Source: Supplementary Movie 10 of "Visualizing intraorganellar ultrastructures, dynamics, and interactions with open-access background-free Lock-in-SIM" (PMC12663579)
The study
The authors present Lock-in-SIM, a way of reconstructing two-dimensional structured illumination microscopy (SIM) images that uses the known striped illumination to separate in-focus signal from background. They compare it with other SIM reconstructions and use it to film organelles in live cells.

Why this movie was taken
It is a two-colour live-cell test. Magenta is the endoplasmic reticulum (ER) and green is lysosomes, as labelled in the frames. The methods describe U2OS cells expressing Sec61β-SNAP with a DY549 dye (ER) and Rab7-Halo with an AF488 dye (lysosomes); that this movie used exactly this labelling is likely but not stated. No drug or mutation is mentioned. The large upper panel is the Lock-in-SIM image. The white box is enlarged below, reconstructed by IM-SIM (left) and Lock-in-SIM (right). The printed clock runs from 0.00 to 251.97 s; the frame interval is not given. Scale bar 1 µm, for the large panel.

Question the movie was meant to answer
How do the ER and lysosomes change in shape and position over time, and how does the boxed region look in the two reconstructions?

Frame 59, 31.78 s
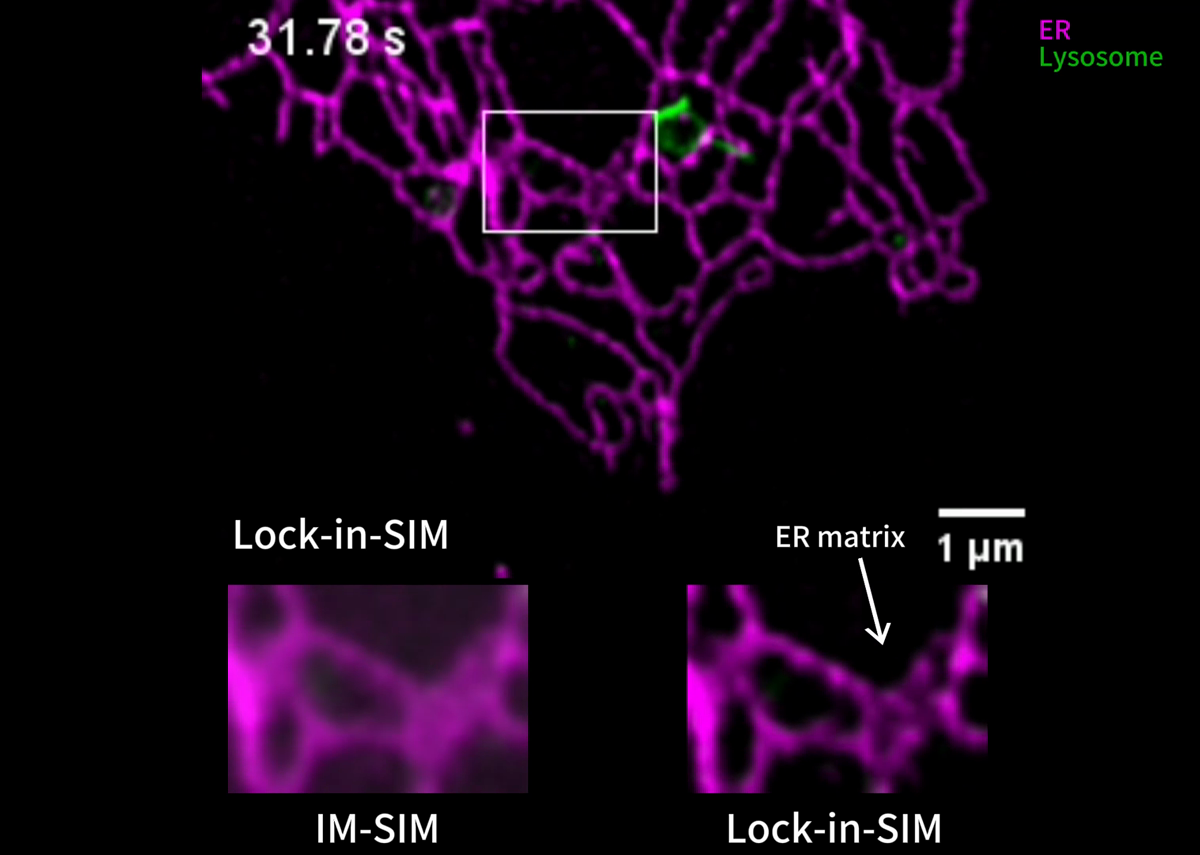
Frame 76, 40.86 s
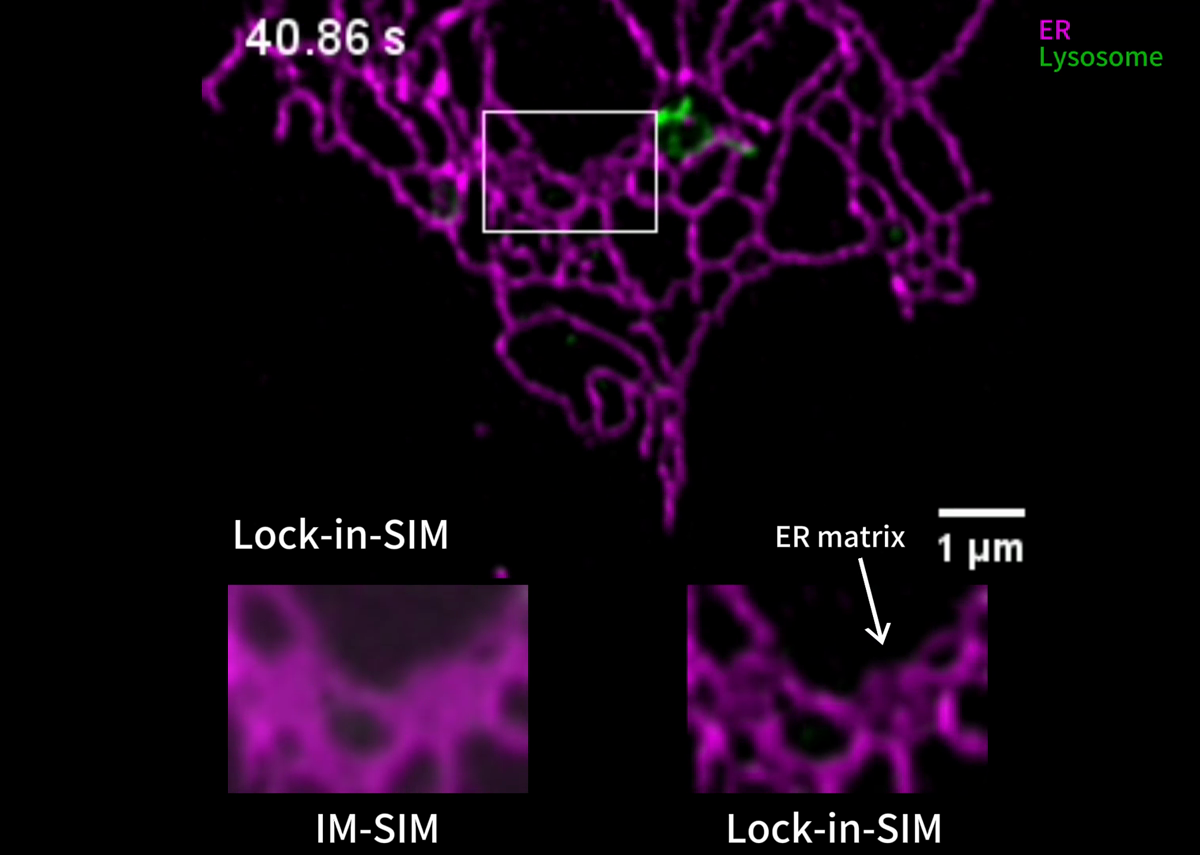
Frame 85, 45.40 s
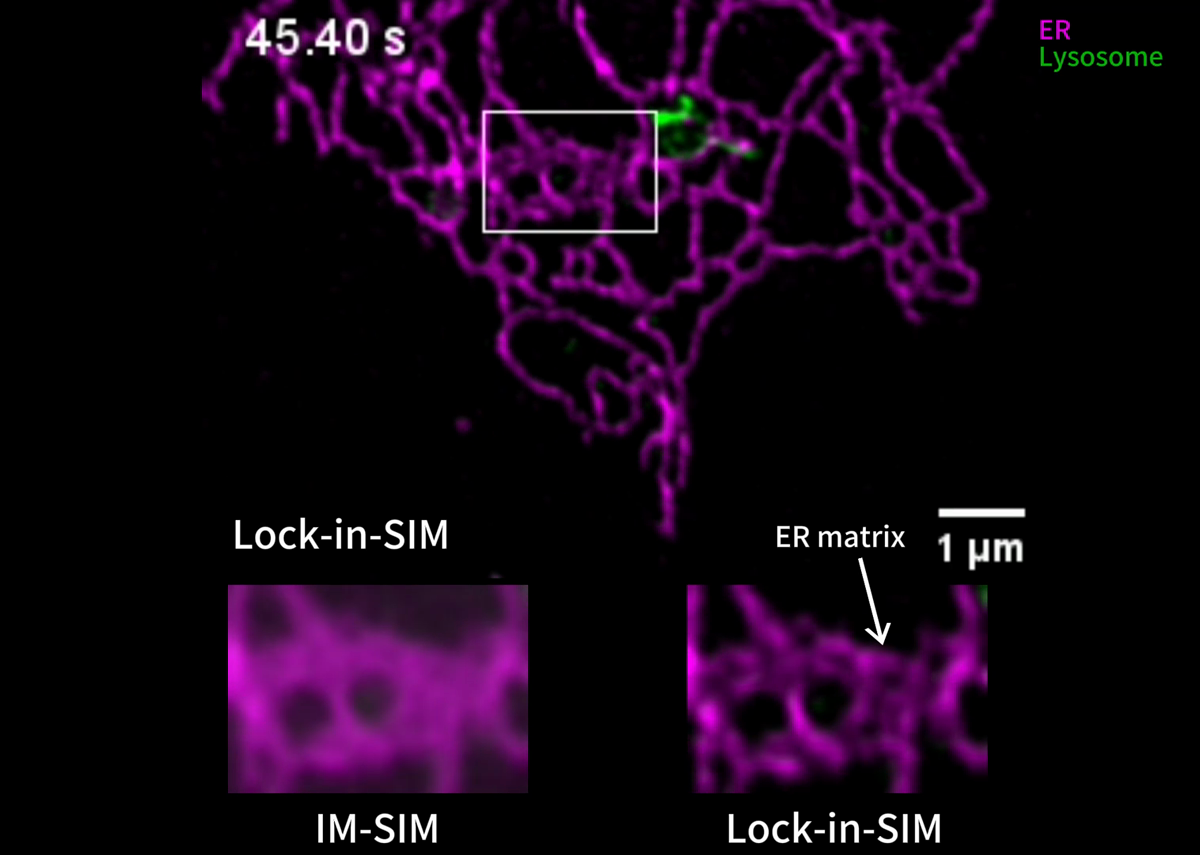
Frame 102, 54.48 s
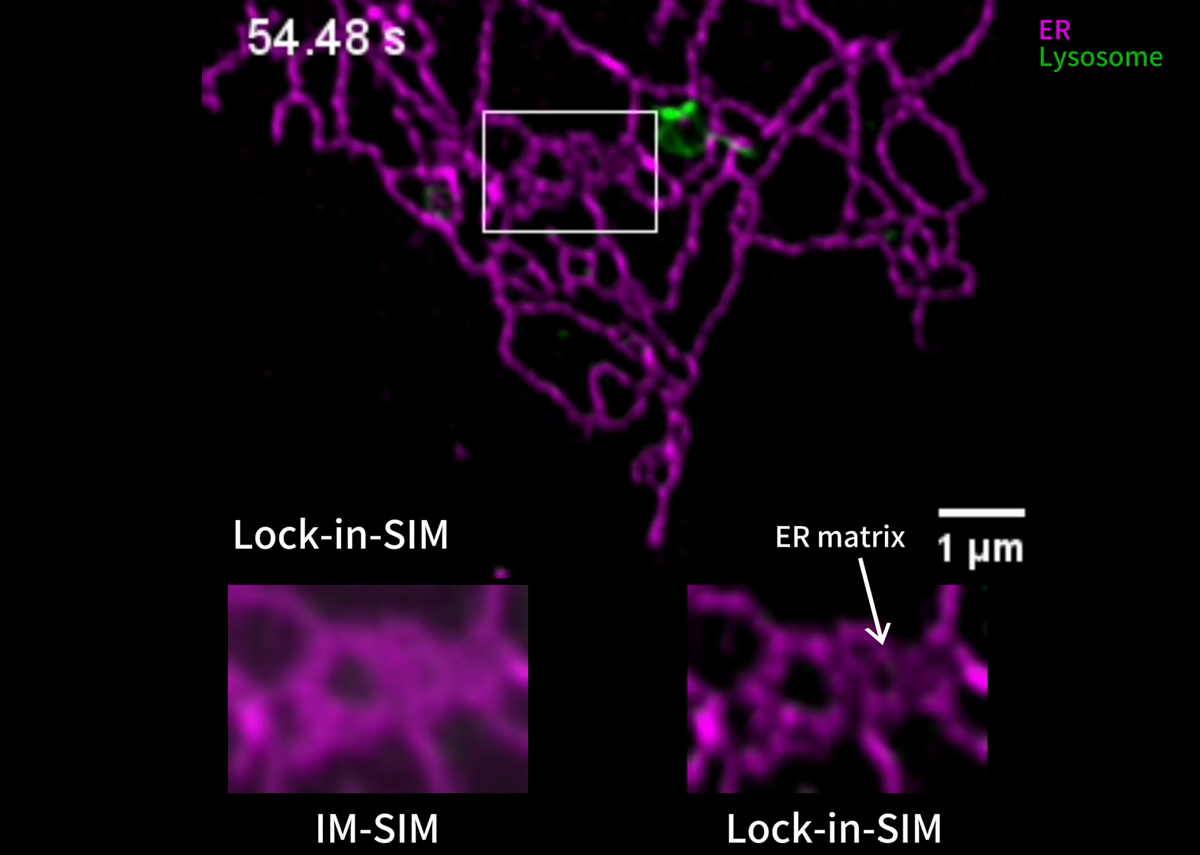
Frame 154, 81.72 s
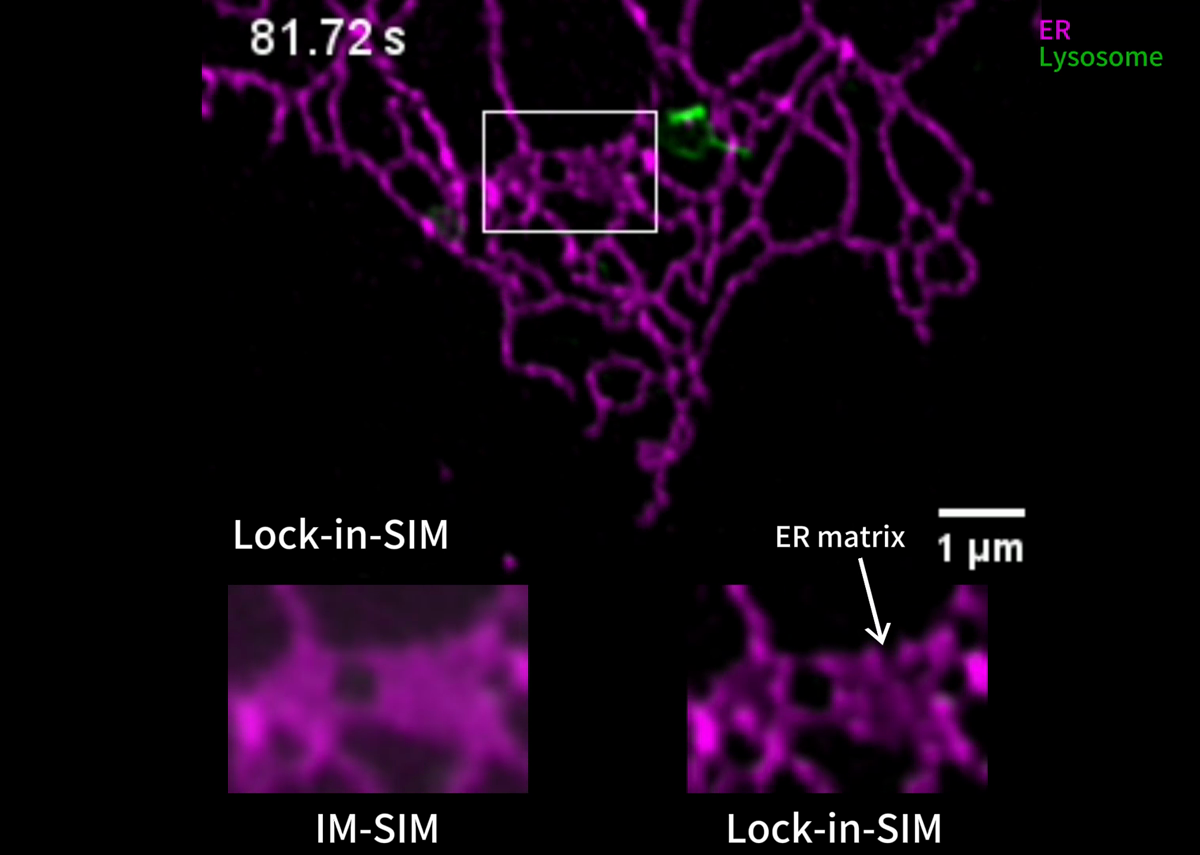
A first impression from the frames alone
An ER matrix keeps its outer form while its holes turn over, then dissolves into open polygons without a stated stimulus. Seen: an open mesh packs into a fine tangle from about 30-45 s. The patch persists to about 110 s while its main hole narrows, widens and shifts. It then opens into simple polygons by about 165 s. The authors label the matrix, but the background does not explain its lifetime, its pore turnover or its dissolution. Established: dense tubular matrices and sheets with moving nanoholes are both known in other cells. Inference: the patch may be a steady state in which new junctions form as fast as tension removes them, and it may dissolve when that balance tips.

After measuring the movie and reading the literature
A short-lived, densely packed patch of ER
Over about two minutes a small piece of the cell's ER network packs into a dense patch and then opens again into ordinary loops; the paper labels and pictures this, and the turnover of its finest holes cannot be followed at this frame rate.

A patch of peripheral ER about two micrometres wide becomes densely packed and then opens again. This is one patch in this movie. Its mechanism could not be tested, the turnover of its finest pores could not be measured, and no net inflow of membrane is shown.

The file holds 112 distinct images 2.27 s apart. Densely filled area in the box rises from 0.8-1.1 to 1.3-1.5 square micrometres at 41-89 s and falls to 0.6-0.7 by 157 s, without a matching peak elsewhere. A search of the field that was not told the site ranked it first. Junctions rise from 16 to 24 and fall to 11.5, with some bleaching in the late fall.

The outer form is only partly kept: outline overlap falls from 0.75 after one frame to 0.49 after 36 s, and the patch splits into two lobes. The main hole shrinks and jumps in position, so it may be several holes in turn.

Inside the patch, texture one frame later matches at 0.43, near the 0.34 of unrelated texture, and is no lower 13.6 s later; ordinary tubules match at 0.82. The interior either rearranges faster than the sampling or is partly reconstruction noise. Births and deaths of pores cannot be counted, so the proposed balance of junction formation and tension stays an inference. A later paper's summary of the original matrix work favours coalescing tubules over constant fusion and fission.

Some measurements cut against a simple account. Lock-in signal in the box relative to the field does not rise during packing. Relative IM-SIM signal rises but does not return, and the full inset gains little at packing. Sharpness of distant tubules changed briefly at about 123-136 s. Movement in depth is therefore unlikely but not excluded.

In Movie 11 one of four top candidates clearly completes the same cycle, between about 57 and 145 s; one stays dense and two are ambiguous. A stricter scan found none. That makes two clear full cycles in two ER movies.

The source paper pictures this sequence in Supplementary Fig. 29a, open at 0 s, 'ER matrix dynamics' at 52-118 s, open at 161 s, and another dynamic matrix in Supplementary Fig. 26. The nearest paper I could open shows mobile, transient holes in ER sheets; the main matrix paper was unavailable. I conclude that the event is real, of a known kind and already pictured. Faster volumetric imaging with raw stripe images would decide the rest.

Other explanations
1. The fine interior mesh is partly reconstruction or motion noise over a sheet-like or blurred area. About 40%; compatible with a real patch. For: texture near the null and not decaying with lag, while tubules score 0.82; somewhat uneven spectrum with angle; a reviewer reports erroneous breaking of continuous structures with poor input, and the authors list motion blur. Against: real sub-frame pore movement gives the same result. Needs raw stripe images; cannot be run.
2. A structure moves in depth. About 15%. For: a single plane; sharpness blip at 123-136 s; flat relative Lock-in signal. Against: gradual changes of topology continuous with neighbouring tubules; no matching change elsewhere in the field. Needs volumetric imaging; cannot be run.
3. The nearby lysosome shapes the patch. About 10%. For: the authors' general statement that lysosomes reshape the matrix; the lysosome sits at the box corner. Against: only a crude centroid was followed; contact and timing were not tested.
4. Junctions form as fast as tension removes them, then the balance tips (first reader). About 10%. For: known atlastin-reticulon balance and lunapark's effect on junctions. Against: no tension measure, pore births unresolved, and a later paper summarises the matrix study as favouring coalescing tubules over constant fusion and fission. Needs faster imaging and perturbation; cannot be run.

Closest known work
Nearest opened: PMC6314542 (Schroeder 2019; by keyword): STED of ER sheets with mobile nanoholes; about half of 24 tracked holes in one cell appeared, disappeared or both. Same: hole turnover inside persisting ER. Differs: subsecond sampling, about 50 nm resolution, sheets distinguished from matrices; no whole patch opening in the passages read. What is left as new is at most the roughly two-minute course of one patch, already pictured in the source paper.
Nixon-Abell 2016 (PMC6528812): attempted, not in the open collection; known here only through other papers. Same: dense, highly dynamic peripheral matrices. Whether it shows full cycles is unchecked.
PMC13193348 (Arabidopsis lunapark; by keyword): summarises matrix tubules as so fast that coalescence is favoured over fusion and fission. Differs: plant overexpression.
PMC5021524 (Wang 2016; by keyword): atlastin-reticulon balance, lunapark and junctions, includes U2OS. Differs: no transient matrix patch in the passages read.
PMC11935122 (by keyword): long STED movies with sheet, tube and junction counts.
PMC8355327 (by keyword): tubule dynamics; says its methods do not apply to matrices.
PMC7708840, PMC6742417 (by keyword): Zika-induced matrices; tubule nanodomains; not this event.

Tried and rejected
Net membrane inflow: proposed in my first draft and withdrawn. The 74 -> 102 -> 73.5 IM-SIM figures covered only the lower part of the inset and were not normalised to the field; relative values do not return, relative Lock-in signal is flat, and the full inset shows little gain during packing. Automatic Lock-in hole tracking: picked up polygons outside the patch. First texture correlation, 0.57 versus 0.66 for tubules: included patch edges and lacked a null; replaced by the interior test. First Movie 11 scan: zero transient patches with strict thresholds and no positive control; repeated with relaxed thresholds and the main movie as control. Largest-closed-hole curve: jumps as polygons open at the box edge. Whole-field focus loss: not supported, though sharpness changed briefly.

